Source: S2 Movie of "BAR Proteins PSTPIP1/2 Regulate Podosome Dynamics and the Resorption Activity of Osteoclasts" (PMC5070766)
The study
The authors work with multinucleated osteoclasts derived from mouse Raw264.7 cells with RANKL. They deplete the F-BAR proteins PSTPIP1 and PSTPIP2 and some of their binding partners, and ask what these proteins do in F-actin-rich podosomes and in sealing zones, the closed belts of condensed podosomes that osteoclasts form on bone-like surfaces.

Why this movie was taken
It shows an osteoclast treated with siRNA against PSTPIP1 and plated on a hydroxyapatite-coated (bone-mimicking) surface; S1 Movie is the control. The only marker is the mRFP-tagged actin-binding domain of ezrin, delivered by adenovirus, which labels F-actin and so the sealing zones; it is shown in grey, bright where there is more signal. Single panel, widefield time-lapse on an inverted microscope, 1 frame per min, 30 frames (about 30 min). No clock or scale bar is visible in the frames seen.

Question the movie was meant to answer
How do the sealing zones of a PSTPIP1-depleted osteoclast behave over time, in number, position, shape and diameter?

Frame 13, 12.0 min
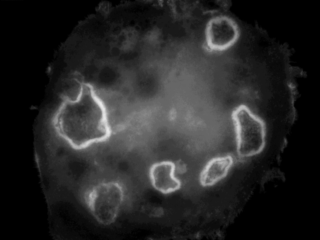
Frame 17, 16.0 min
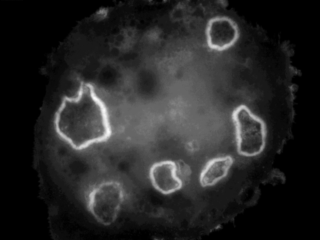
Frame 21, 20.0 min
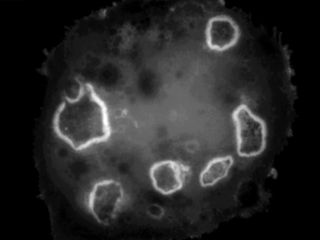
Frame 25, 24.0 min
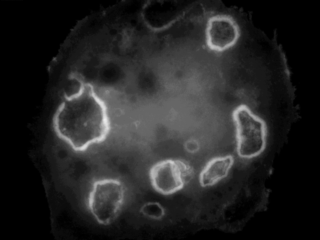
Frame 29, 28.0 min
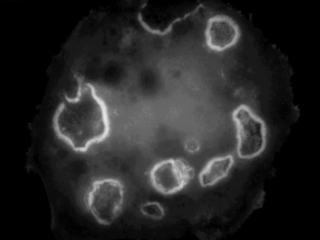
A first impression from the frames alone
The small belt keeps its old wall while a strand-filled lobe builds outside it, giving a two-compartment zone. Frames: a diffuse actin patch appears outside the indented wall at about 10-12 min. It gains curved strands from about 15 min and becomes a compact lobe by 24-29 min. The concave wall fills out until about 20 min, then stays as a chord between the original ring and the lobe. The opposite wall hardly moves. An earlier lobe at the lower end (about 1-8 min) was absorbed into the rim as a corner. Growth therefore seems to go in rounds: cloud outside, condensation, incorporation. The second round stalls with the old wall still in place. Established: expanding sealing zones are reported to add podosomes outside and lose them inside. Inference: assembly outside continues while loss of the old wall lags, which could be one way expansion fails after PSTPIP1 depletion. This could also be an ordinary slow expansion cut off by the end of the movie.

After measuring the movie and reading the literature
A growing adhesion ring meets a side patch
In one osteoclast lacking PSTPIP1, an actin patch formed beside one growing adhesion ring, the ring's old wall paused against it for about eight minutes, and most of that wall was moving into the patch when the film ended.

First, what could not be tested. There is one PSTPIP1-depleted movie and one such event in it, so no link to PSTPIP1 can be drawn. Widefield imaging cannot show whether the lobe lies in the adhesion plane, and the film ends before the event does.

A sealing zone is the closed actin belt with which an osteoclast grips bone. In this cell one small belt grew on one side. The first reader saw an actin cloud form outside the indented wall and become a strand-filled lobe, with the old wall left as a partition, and suggested that loss of the old wall lags.

The shapes are real. Lobe signal was flat at 61-67 grey levels to frame 11 and reached 149 at frame 30, with nearby boxes steady and drift at most 0.6 px. The pause is real too: the wall's inner edge halted in 11 of 11 rows over frames 20-27.

Two parts of the story are weaker. The wall peak was already advancing at 0.44-0.58 px/min (y170-178) before any patch existed, so advance does not need a cloud. And in 6 of 11 rows the inner edge moved 1.6-2.9 px outward at frames 29-30, a median shift of 1.6 px against -0.89 to +0.69 in earlier windows. That rests on two frames, and the opposite wall shifted as well.

One measurement favours the first reader. Beside the first patch, at y166-168, the inner edge almost stopped at frame 11 while the wall peak moved on, so the wall widened outward and kept its inner side for about 19 minutes. The rim is oblique there.

Comparators are few. A control partition in S1 lasted about 6 frames and ended in collapse. One in PTPN6-depleted S7 lasted at least 8 frames, then cleared. The S2 chord lasted about 8-9. The ranges overlap, but two events cannot settle it. The exact strand-filled form appeared in 0 of 5 other movies.

Fig 1D prints this belt, lobed at 20 and 30 min, and Fig 1F plots diameters; the passages read do not describe the lobe. The nearest paper, PMC3230604, reports expansion, fusion with loss at the contact, and arrest at barriers; PMC5979552 reports patches before zones.

I judge slow, ordinary growth and joining likeliest (about 60%), with a PSTPIP1-dependent lag at about 15%.

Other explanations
1. Loss of the old wall lags because PSTPIP1 is absent (first reader). About 15%. For: inner edge held at y166-168 while the wall widened outward; 11 of 11 rows paused for f20-27; authors' model that PSTPIP1 drives disassembly. Against: the same wall's inner edge had moved 0.3-0.7 px/min at y170-184 in f11-20, so inner loss was working there; late resumption; an S7 septum lasting >=8 frames without PSTPIP1 siRNA. Needs many belts with and without PSTPIP1; not available.

2. Contact with the lobe or a local substrate barrier stops the wall. About 13%. For: the stop at y166-176 comes as the lobe turns dense (f19-21). Against: the stop also occurs at y182-186, where the outside box (y182-190) stays 57-70; barrier not imaged.

3. Lobe is a ruffle, fold or actin wave out of the adhesion plane. About 10%. For: smooth disc, curved strands, one focal plane. Against: remains attached about 18 min and the wall shifts into it. Not excluded.

4. Artefact of drift, exposure or bleaching. <2%.

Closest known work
Nearest: PMC3230604 (opened). Sealing zones expand by new outer podosomes and inner loss, 1-3 um/min; zone fusion is common and ends with local podosome disassembly at the contact; expansion arrests at non-adhesive barriers. Same: growth, joining, loss of the shared wall. Differs: patterned glass, no PSTPIP1 depletion, much faster, no strand-filled lobe.
PMC5979552 (opened): an uncharacterised actin patch precedes the sealing zone on apatite-collagen and dentin; fusion and fission common. Differs: patch not described beside an existing zone in the passages read.
PMC1779809 (opened): rings extend, merge with neighbours and stabilise; high-resolution EM.
PMC9255968 (opened): core architecture; no lobe or partition in the passages read.
PMC5070766: the source.
Left as new: only the sequence patch, strands, chord, late shift beside an existing zone, seen once.

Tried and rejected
Drift, exposure and bleaching: rejected. Patch as trigger of advance: rejected, the wall moved before it. Lobe contact as sole cause of the stop: weakened, rows without lobe stop too. Old wall fixed to the end: rejected for 6 of 11 rows, not for the others. Corrected from my first draft: I said the S7 partition cleared in 3-4 min; with contrast measured it lasted at least 8 frames. I also said wall motion was unaffected by the patch; this holds for the peak and for rows y172-180, but not for the inner edge at y166-168. Septum statistics across movies: not possible, 2 hand-picked comparators.

